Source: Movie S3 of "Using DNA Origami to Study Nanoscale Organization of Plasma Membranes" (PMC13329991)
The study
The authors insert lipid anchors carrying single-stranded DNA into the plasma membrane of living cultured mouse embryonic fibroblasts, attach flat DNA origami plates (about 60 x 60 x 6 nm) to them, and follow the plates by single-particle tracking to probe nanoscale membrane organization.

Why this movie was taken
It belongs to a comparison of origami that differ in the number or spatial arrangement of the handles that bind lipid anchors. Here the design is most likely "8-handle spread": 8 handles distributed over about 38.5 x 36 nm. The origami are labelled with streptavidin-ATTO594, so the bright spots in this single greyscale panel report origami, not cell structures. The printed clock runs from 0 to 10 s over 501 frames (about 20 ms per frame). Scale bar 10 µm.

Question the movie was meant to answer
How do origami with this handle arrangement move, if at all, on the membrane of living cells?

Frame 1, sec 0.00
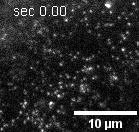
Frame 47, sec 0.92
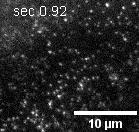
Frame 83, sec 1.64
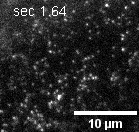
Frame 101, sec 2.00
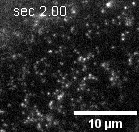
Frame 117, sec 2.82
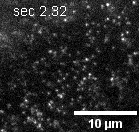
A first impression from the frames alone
One site stays lit for most of 10 s while its spot wanders within about half a micrometre and comes back. Frames: by eye on the sheets, a bright spot here is present in most samples from start to end. It drifts slightly down and left near 3.1-3.6 s, then back and up by about 4-5 s. It climbs a few tenths of a micrometre by about 8 s and has partly returned by 9.4-10 s. The excursion is about 0.4-0.6 µm and does not grow steadily, while the dark-area plate and the arc-bend plate stay fixed. Known: a tracer in an actin-linked corral explores a bounded area and then plateaus; a plate stuck to glass should not wander. Inference: this may be a multivalent plate still moving in a small membrane compartment, or on a flexible tether, rather than glued down. If so, 'immobile' mixes stuck plates with slowly exploring confined ones. Several plates alternately lighting up at neighbouring sites is the main alternative, and the notes record fast blinking in this region.

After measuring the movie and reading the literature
One membrane probe sits still, then slowly wanders
One DNA plate on a living cell stayed at one spot for about 2.5 seconds and then drifted slowly over about half a micrometre, the stop-and-go motion the authors already describe, with no evidence in this track of a wall holding it in.

Whatever holds the plate at first cannot be identified here: no fixed-cell or latrunculin movie of this design is supplied. What follows is one trajectory plus a census of one cell per movie.

The observation is real. The spot is found in 501 of 501 frames and follows the path described: down and left near 3-3.7 s, back by 4 s, up by 8 s, partly back at the end. The field drifts at most 16 nm. The best reference plate stays within 47 nm, although a second strays 126 nm, so 'fixed' is relative.

The reader missed that for the first 2.5 s the plate does not wander. Its scatter of 24-30 nm is about the localisation error. Its mobility then rises from about 0.002 to 0.016 µm2/s. Constant mobility never produced so quiet a stretch in 4000 runs. I chose that test after seeing the trace, so I applied it to every long wandering track: 10 of 21 here and 11 of 21 in the 72-handle movie also fail constant mobility at p<0.01. The target is typical, though gap-filling and plate swaps may inflate these counts.

It is most likely one object. Fixed plates lighting in turn, simulated with two to ten sites, give positions uncorrelated within a site; the real ones are strongly correlated (0.94 to 0.58). The spot never steps more than 155 nm, keeps its width, and passes through intermediate positions. Neighbours show no common motion with it, on limited overlap. A small vesicle is not excluded.

A cage is not supported. The mean squared displacement flattens beyond 4 s, but a free Brownian track of this length often does (p 0.24 overall, 0.40 and 0.52 after release). Only 2 of 21 wandering tracks are tighter than Brownian at p<0.05, near chance. A wider compartment remains possible. So 'moving, not glued' holds after 2.5 s; 'bounded' does not.

The paper already reports this: its diffusion-confinement section, Fig 3 and Movie S5 show 72-handle plates alternating between pinning and slow diffusion in the same range, its abstract graphic draws the cycle, and the text discusses nanodomains, topography and corrals. Temporary arrest is also known for GPI-anchored proteins. What is left is a visible example in the 8-spread design. The idea that low-mobility classes mix pinned and wandering plates (18 of 45 tracks) rests on a threshold read from a figure and on a linker that broke the target track. I score this as ordinary and already explained.

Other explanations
1) Bounded compartment or flexible tether (reader), about 10-15%. For: MSD flattens near 0.12 µm2 beyond 4 s. Against: one finite Brownian track flattens as much (p 0.24-0.52); only 2 of 21 wandering tracks here and 1 of 21 in S4 are tighter than Brownian at p<0.05, about the 1 of 21 expected by chance. A compartment wider than the explored region is not excluded.
2) Fixed plates lighting in turn, under 3%. Two sites give 424 nm jumps (that simulation had only 14 nm noise, so I repeated it at 26-29 nm). With 2-10 fixed sites fitted to the real cloud, positions within a site should be uncorrelated from frame to frame (simulated lag-1 -0.06 to 0.07); observed 0.94 falling to 0.58 at 10 sites, and within-site scatter 107 to 39 nm against 26-31 nm. A very dense mesh of sites cannot be excluded formally.
3) Stage drift, under 1% (at most 16 nm).
4) Local sliding of the membrane, under 5%: correlation with 14 neighbours within 4 µm ranges from -0.44 to 0.47 with no common sign, several on only 6-8 intervals.
5) Endocytic vesicle or aggregate, about 5%: untested.

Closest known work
PMC13329991 (source, opened): same cycle and similar D for 72 handles; only the design differs. PMC5691105 (opened in passages): prion protein and Thy1 show repeated immobilisation of about 0.7-1 s; it cites CD59 clusters alternating slow diffusion (1.2 s) and arrest (0.57 s); different probes, shorter pauses. PMC6226389 (opened in passages): multivalent gold/cholera toxin/GM1 particles switch between free diffusion and 18 nm traps for about 0.024 s, model membranes. Abstract only: PMC7060040 (KRas, nested domains), PMC12597221 (100-110 nm lipid compartments). Left as new: only that the cycle can be seen in an 8-spread plate.

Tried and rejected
Drift, duplicate frames, two to ten alternating fixed sites (simulated), co-moving neighbours, and a corral plateau (Brownian simulations) were tested and not supported. Reference plates were hard to find: fits at 133,3 failed, 108,5 and 78,52 were found in only 107 and 153 frames, 84,78 is contaminated by a neighbour for 50 frames, and 113,47 and 66,19 are not perfectly still. A first version of the improved census gave no output and was rerun.

